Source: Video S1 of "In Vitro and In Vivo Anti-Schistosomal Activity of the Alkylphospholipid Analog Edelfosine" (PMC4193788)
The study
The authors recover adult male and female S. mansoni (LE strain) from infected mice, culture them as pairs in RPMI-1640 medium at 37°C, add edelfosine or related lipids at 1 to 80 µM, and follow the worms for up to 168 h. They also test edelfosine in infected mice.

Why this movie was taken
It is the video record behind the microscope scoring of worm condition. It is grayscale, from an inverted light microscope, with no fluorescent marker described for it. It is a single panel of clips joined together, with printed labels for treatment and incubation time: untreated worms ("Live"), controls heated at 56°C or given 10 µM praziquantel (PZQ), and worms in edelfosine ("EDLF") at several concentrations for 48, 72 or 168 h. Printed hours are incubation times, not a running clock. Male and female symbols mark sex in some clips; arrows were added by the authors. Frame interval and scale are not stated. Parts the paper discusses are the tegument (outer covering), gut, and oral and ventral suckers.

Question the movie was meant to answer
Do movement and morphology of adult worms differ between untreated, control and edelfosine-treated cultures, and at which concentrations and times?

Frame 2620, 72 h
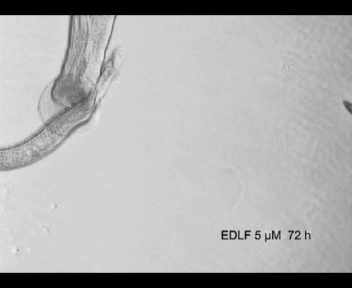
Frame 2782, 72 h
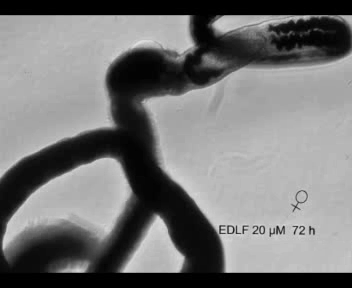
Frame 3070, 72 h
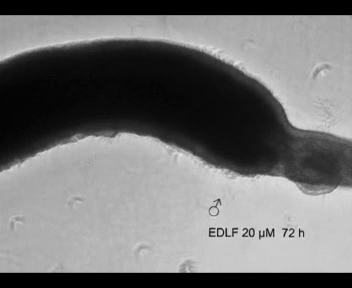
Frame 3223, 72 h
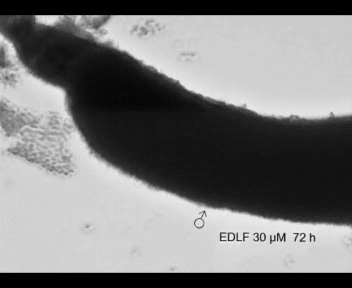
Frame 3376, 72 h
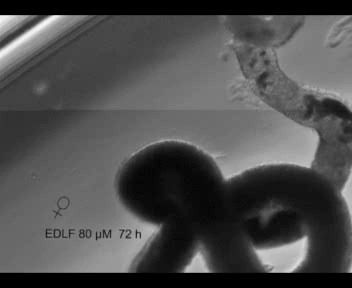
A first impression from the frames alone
Ventral sucker still contracts on a worm whose trunk barely moves. Seen: the sucker rim narrows and darkens, then spreads back, while the trunk keeps its curve and its flanks stay ragged. Between contact-sheet frames the sucker lobe changes profile against a nearly unchanged trunk outline. Known: suckers have their own radial and circular muscle, separate from the body-wall layers. Inference: edelfosine may silence body-wall muscle, or the trunk beneath the damaged tegument, before the suckers. If so, there is an order of failure, and worms scored dead by trunk movement may still be alive.

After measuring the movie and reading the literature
One fluke's sucker clenches while its trunk stays rigid
In one male blood fluke kept for three days in 20 µM edelfosine, the ventral sucker clenched once and reopened while the trunk beside it kept its shape, although the paper cites this same movie as showing sucker paralysis.

One male, one contraction: that is the whole count. The tests needed for an order of failure (the same worms followed in time, a viability dye, an untreated trunk filmed for as long) cannot be run here.

What is seen. After 72 h in 20 µM edelfosine the male's dark, ragged trunk fills the frame and its ventral sucker projects below the forebody. The sucker's chord is 44-46 px, falls to 33-35 px in three sampled frames (2948-2962), and recovers to 41-45 px. The drop appears in 13 of 15 measurement settings; the two loosest masks miss it. The rim and the dark centre change together and recover. Plate debris is fixed and sharp, and trunk width stays within 1-2 px. Forebody thickness is constant. One heat-killed sucker drifts down slowly without recovery.

What goes against the first reader. The contraction comes before the stated window; inside it there is at most a twitch near noise. The forebody moves too, so the contrast is front end against trunk. The trunk tilts slowly as a rigid piece. At 48 h in the same dose, a different male moves both.

What it means. Active sucker muscle is well supported for this animal. Why the trunk is still is untested. The most likely reading is the ordinary late stage of declining motility; a simple pause is not excluded. Selective sparing of the sucker by edelfosine is possible, at about one in ten.

The paper. It says this video shows oral and ventral sucker paralysis, giving no dose or time. This male is a counter-example at 20 µM and 72 h; it says nothing about higher doses. The concern that worms were scored dead by trunk movement is not supported: death meant no movement for 2 min, and the available table with all worms dead at 20 µM is for 168 h. MTT signal at 20 µM, 72 h is lowered but above heat-killed. The 72 h score table was not available, and no figure viewed separates sucker from trunk.

The literature. A Fasciola scale already has 'movement of the suckers only' just above dead, and the WHO-TDR scale for S. mansoni grades regional movement. What is left as new is one measured example under edelfosine. Searches were limited.

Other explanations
(1) Normal pause: a worm can rest its trunk while sucker and forebody probe. For: 147 frames only. Against: ragged trunk; 20 µM worms are all scored significantly motility-reduced, though that table is for 168 h. In the untreated clips the dark area varies by 23% (48 h) and 6% (72 h) against 0.1% here, but those clips are framed differently and include camera or whole-worm shifts, so this is weak. About 0.28; not excluded.
(2) Forebody roll alters the projected sucker. For: forebody edge moves; roll about the long axis cannot be measured directly. Against: forebody thickness constant and pitch uncorrelated. About 0.06.
(3) Focus, stage drift, compression, threshold choice. For: 2 of 15 settings miss the event. Against: fixed sharp debris, unchanged trunk, 13 of 15 settings. About 0.02.
(4) Edelfosine stops trunk muscle before sucker muscle. For: at 48 h trunk and front end both move; the paper reports muscle-layer destruction at 20 µM for 2 days. Against: different worms, no serial record, and the paper states sucker paralysis. About 0.10. This can overlap with the favoured reading.

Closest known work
Nearest: PMC6216039 (opened, passages): motility scale with 1 = 'movement of the suckers only and slight contraction of the body', 0 = dead, in the fluke Fasciola hepatica. Same: moving suckers on a near-still body as the last grade before death. Differs: other fluke, other compound, scored by eye. Left as new: only a measured single example in S. mansoni under edelfosine.
PMC4358835 (opened, passages): WHO-TDR scale for adult S. mansoni, 1 = gut peristalsis only, 2 = occasional head and tail movement. Same species and regional grades; sucker not named.
PMC4055629 (opened, passages): ventral sucker attachment and tail-tip speed scored separately in S. mansoni under kinase modulators. Same: parts scored apart. Differs: sucker detachment is the effect.
PMC5589257 (opened, passages): miltefosine; death = no body movement for 2 min; no sucker score under drug in the passages read.
PMC4507859 (opened by keyword): edelfosine with praziquantel; no sucker passage found.
PMC13171981 (opened, passages): nitazoxanide; suckers wrinkled by SEM, motility scored per worm.
PMC7284125 (opened by keyword): no match for sucker.

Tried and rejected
Phase correlation on the sucker box: insensitive to shape change. Whole-clip temporal SD as a live/dead measure: high even in some dead clips, so not used. Reader's window as the site of the event: rejected. Forebody pitch (r = -0.20) and thickness (r = -0.14) as causes of the chord change. Chord at offset 2 px with thresholds 195 and 200: event not seen. Trunk stillness at 20 µM 48 h: rejected; trunk edge shifts about 45-50 px and rigid registration leaves 7-45 grey levels, so it moves and changes shape or focus. Dark-area variation against untreated clips: weak, framing differs. Female 20 µM 72 h clip: overlapping worms, no sucker/trunk comparison made.

